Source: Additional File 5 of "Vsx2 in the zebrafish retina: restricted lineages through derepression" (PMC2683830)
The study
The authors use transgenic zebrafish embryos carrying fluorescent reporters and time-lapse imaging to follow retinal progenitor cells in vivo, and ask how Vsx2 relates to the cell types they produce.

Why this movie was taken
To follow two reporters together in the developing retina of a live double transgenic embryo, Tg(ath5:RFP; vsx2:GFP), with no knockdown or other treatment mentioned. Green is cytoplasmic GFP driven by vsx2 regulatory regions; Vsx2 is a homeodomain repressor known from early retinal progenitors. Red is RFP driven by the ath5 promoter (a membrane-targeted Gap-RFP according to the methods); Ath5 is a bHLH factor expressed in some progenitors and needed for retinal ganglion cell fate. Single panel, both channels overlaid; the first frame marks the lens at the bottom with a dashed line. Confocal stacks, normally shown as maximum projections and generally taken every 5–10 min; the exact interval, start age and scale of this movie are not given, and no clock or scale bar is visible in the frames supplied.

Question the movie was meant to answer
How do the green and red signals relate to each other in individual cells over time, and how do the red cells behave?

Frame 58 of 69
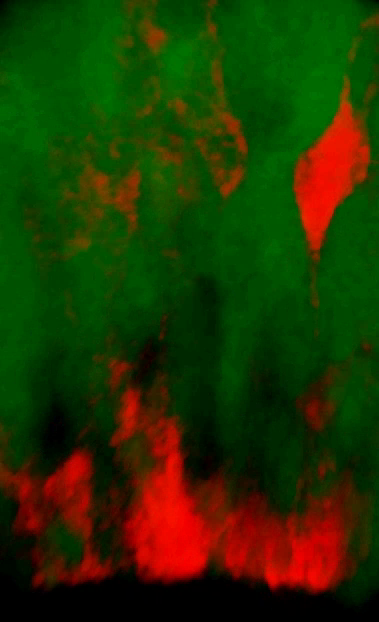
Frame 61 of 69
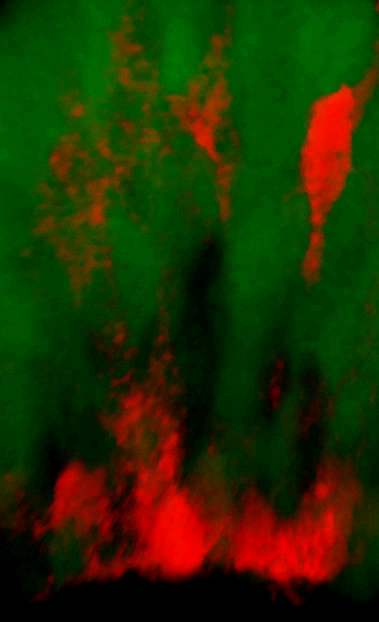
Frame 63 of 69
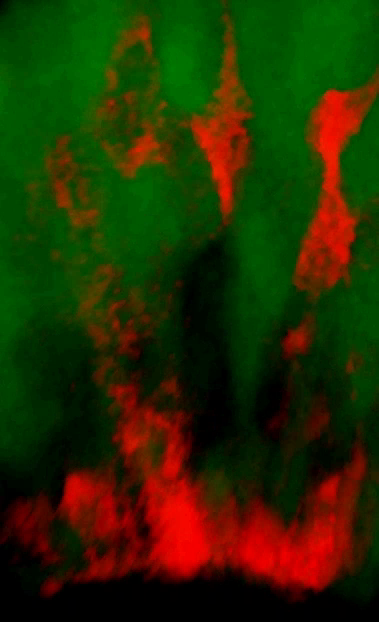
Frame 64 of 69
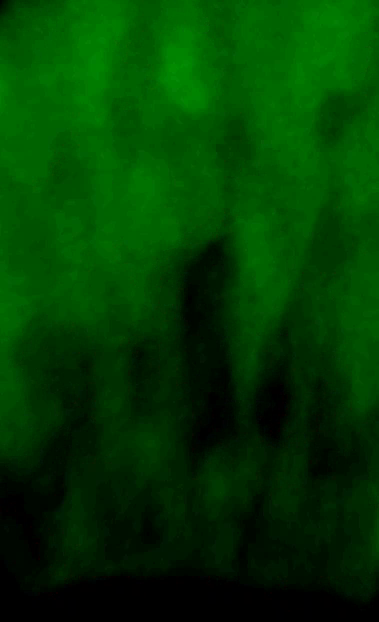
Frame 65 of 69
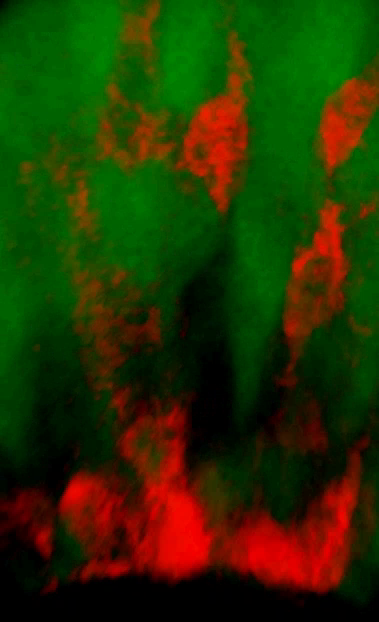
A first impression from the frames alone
A vsx2-low zone with little ath5 reporter opens above the ganglion cell layer. Seen: dark columns without GFP and mostly without RFP lengthen from frame 57 and merge into a broad zone by 69. The GFP-only view at 64 shows that RFP is not hiding GFP there. Established: retinal lineages other than ath5 also lose Vsx2, and amacrine cells form next to the ganglion cell layer. Inference: this may be the first sign of lamination, a second wave of vsx2-low, ath5-low cells in the future amacrine position. Gaps, loss of signal with depth, or thinning of the projected stack could also do it.

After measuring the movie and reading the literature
Progenitor marker clears from inner retina beyond ganglion cells
Late in this one movie, gaps lacking the progenitor marker open just above the young ganglion cells and merge into a dark band that is mostly, but not wholly, free of the ganglion-lineage marker; the paper already shows it, and which cells fill it was not tested.

The tests that would settle what this zone is, namely a nuclear label, an amacrine marker and single optical slices, cannot be run on this movie. What follows is firm about the dark zone and tentative about its cells.

Early retinal progenitors express vsx2:GFP; cells committing to other fates lose it, and ganglion cells carry strong ath5:RFP. The first reader saw a zone low in both colours open above the ganglion cells.

It is there, in one retina. In RFP-poor pixels just apical to the red layer, GFP falls from 63 (frame 52) to 28 (frame 64) and 5 (frame 69) while apical GFP holds at 82-101. It starts as radial columns with sharp sides; the central one appears at frame 58, extends apically until about 61, then merges with neighbours. Frame 64 is the green layer of frame 63 (r=0.998), so red is not hiding green in the columns.

'With little ath5 reporter' needs narrowing. At frame 64, 2 of 4 holes are nearly RFP-free and the others carry RFP over 36% and 43% of their area; by area 63-74% of dark pixels lack RFP. Boosted frame 47 shows that the normal display hides weak RFP. The same red line is known to be fainter in amacrine cells than in ganglion cells, and most inhibitory neurons pass through Ath5 expression. A separate ath5-negative lineage is therefore not shown.

Some results weaken the biology. The basal layer dims too, and at frame 64 the zone as a band is no darker than that layer; only the two RFP-poor columns are, the larger by less than one standard deviation. Late clipping or stack effects may exaggerate the last frames. The central column extends apically, whereas amacrine cells are expected to migrate basally.

Ordinary differentiation remains most likely, about 60%. Additional File 1 has a GFP-low inner zone. In Additional File 4, GFP-low detections at inner depth are 1 of 10 early and 16 of 50 later, counting recurring nuclei, but the clone-wide rise depends on threshold. Whether the zone holds amacrine cells, and by what mechanism it forms, is inference.

The paper largely has it. Figure 9F' shows the zone from this movie, the text reports ath5-negative holes, Figure 8 presumes inner-INL amacrines, and Figure 15 draws a possible amacrine branch leaving Vsx2 progenitors. Only the time course is undescribed. Interest is low.

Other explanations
1. Faint Ath5-lineage cells or young ganglion cells, not an ath5-low population. For: boosted frame 47; 2 of 4 holes at frame 64 carry RFP over 36-43% of area. Against: RFP about 1.3 in the main column. Overlaps with the favoured reading; about 40% that it covers most of the zone.
2. Depth loss, stack trimming, tilt or black-level clipping. For: basal GFP also falls, the band mean at frame 64 does not exceed a monotonic gradient, and slices are unavailable. Against: apical GFP and basal RFP hold; columns have sharp lateral edges (GFP 1-17 between flanks of 50-86). About 15% as main cause; likely exaggerates frames 67-69.
3. Early neuropil or gap without cell bodies. For: position, no nuclear label. Against: radial columns, not a thin tangential sheet. About 12% as main cause.
4. Vsx1 progenitors, the paper's suggestion for ath5-negative holes. No vsx1 channel here; S3 shows vsx1:GFP mostly in outer INL at later times. About 10%.
5. RFP opacity hiding green. Real in this file but excluded for the columns by green-only frame 64; under 5%.

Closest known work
Nearest: PMC2683830 (opened, source). Same movie, same zone pictured in Figure 9F', ath5-negative holes and an amacrine branch proposed. Left as new: only the frame-by-frame opening of the zone in one retina.
PMC4529032 (opened): inhibitory neurons in the retinal centre while ganglion cells still migrate, initially interdigitated; most express Ath5. Differs: vsx2 loss not followed.
PMC3994774 (opened): Atoh7:gapRFP/Ptf1a:GFP/Crx:gapCFP differentiation wave; same red line, weaker outside ganglion cells. Differs: no vsx2 reporter in that combination.
PMC2746205 (opened): ptf1a:GFP cells migrate to the centre of the neuroepithelium, future amacrine position. Differs: no vsx2.
PMC7679139 opened for vsx2 terms, no match. PMC3485567 seen in search only.

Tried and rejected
Red masking (excluded for the columns by green-only frame 64). Global bleaching or gain change (apical band level). 'Darker than the deeper layer' as a general argument against depth loss: withdrawn, since it holds for two columns only, one by less than 1 sd, and not for the band mean. 'All holes lack ath5': rejected, 2 of 4 in frame 64 and weak RFP in boosted frame 47. Rise of GFP-low nuclei across the whole S4 clone: not robust to threshold. Converting frames to hours: no clock. Following dark cells from an apical birth: failed; the central column appears abruptly at 58 and extends apically, the opposite of the basal migration expected of amacrine cells. Nuclear, ptf1a and single-slice tests cannot be run here. Searches for a closer paper on vsx2 loss and amacrine-layer formation found none.

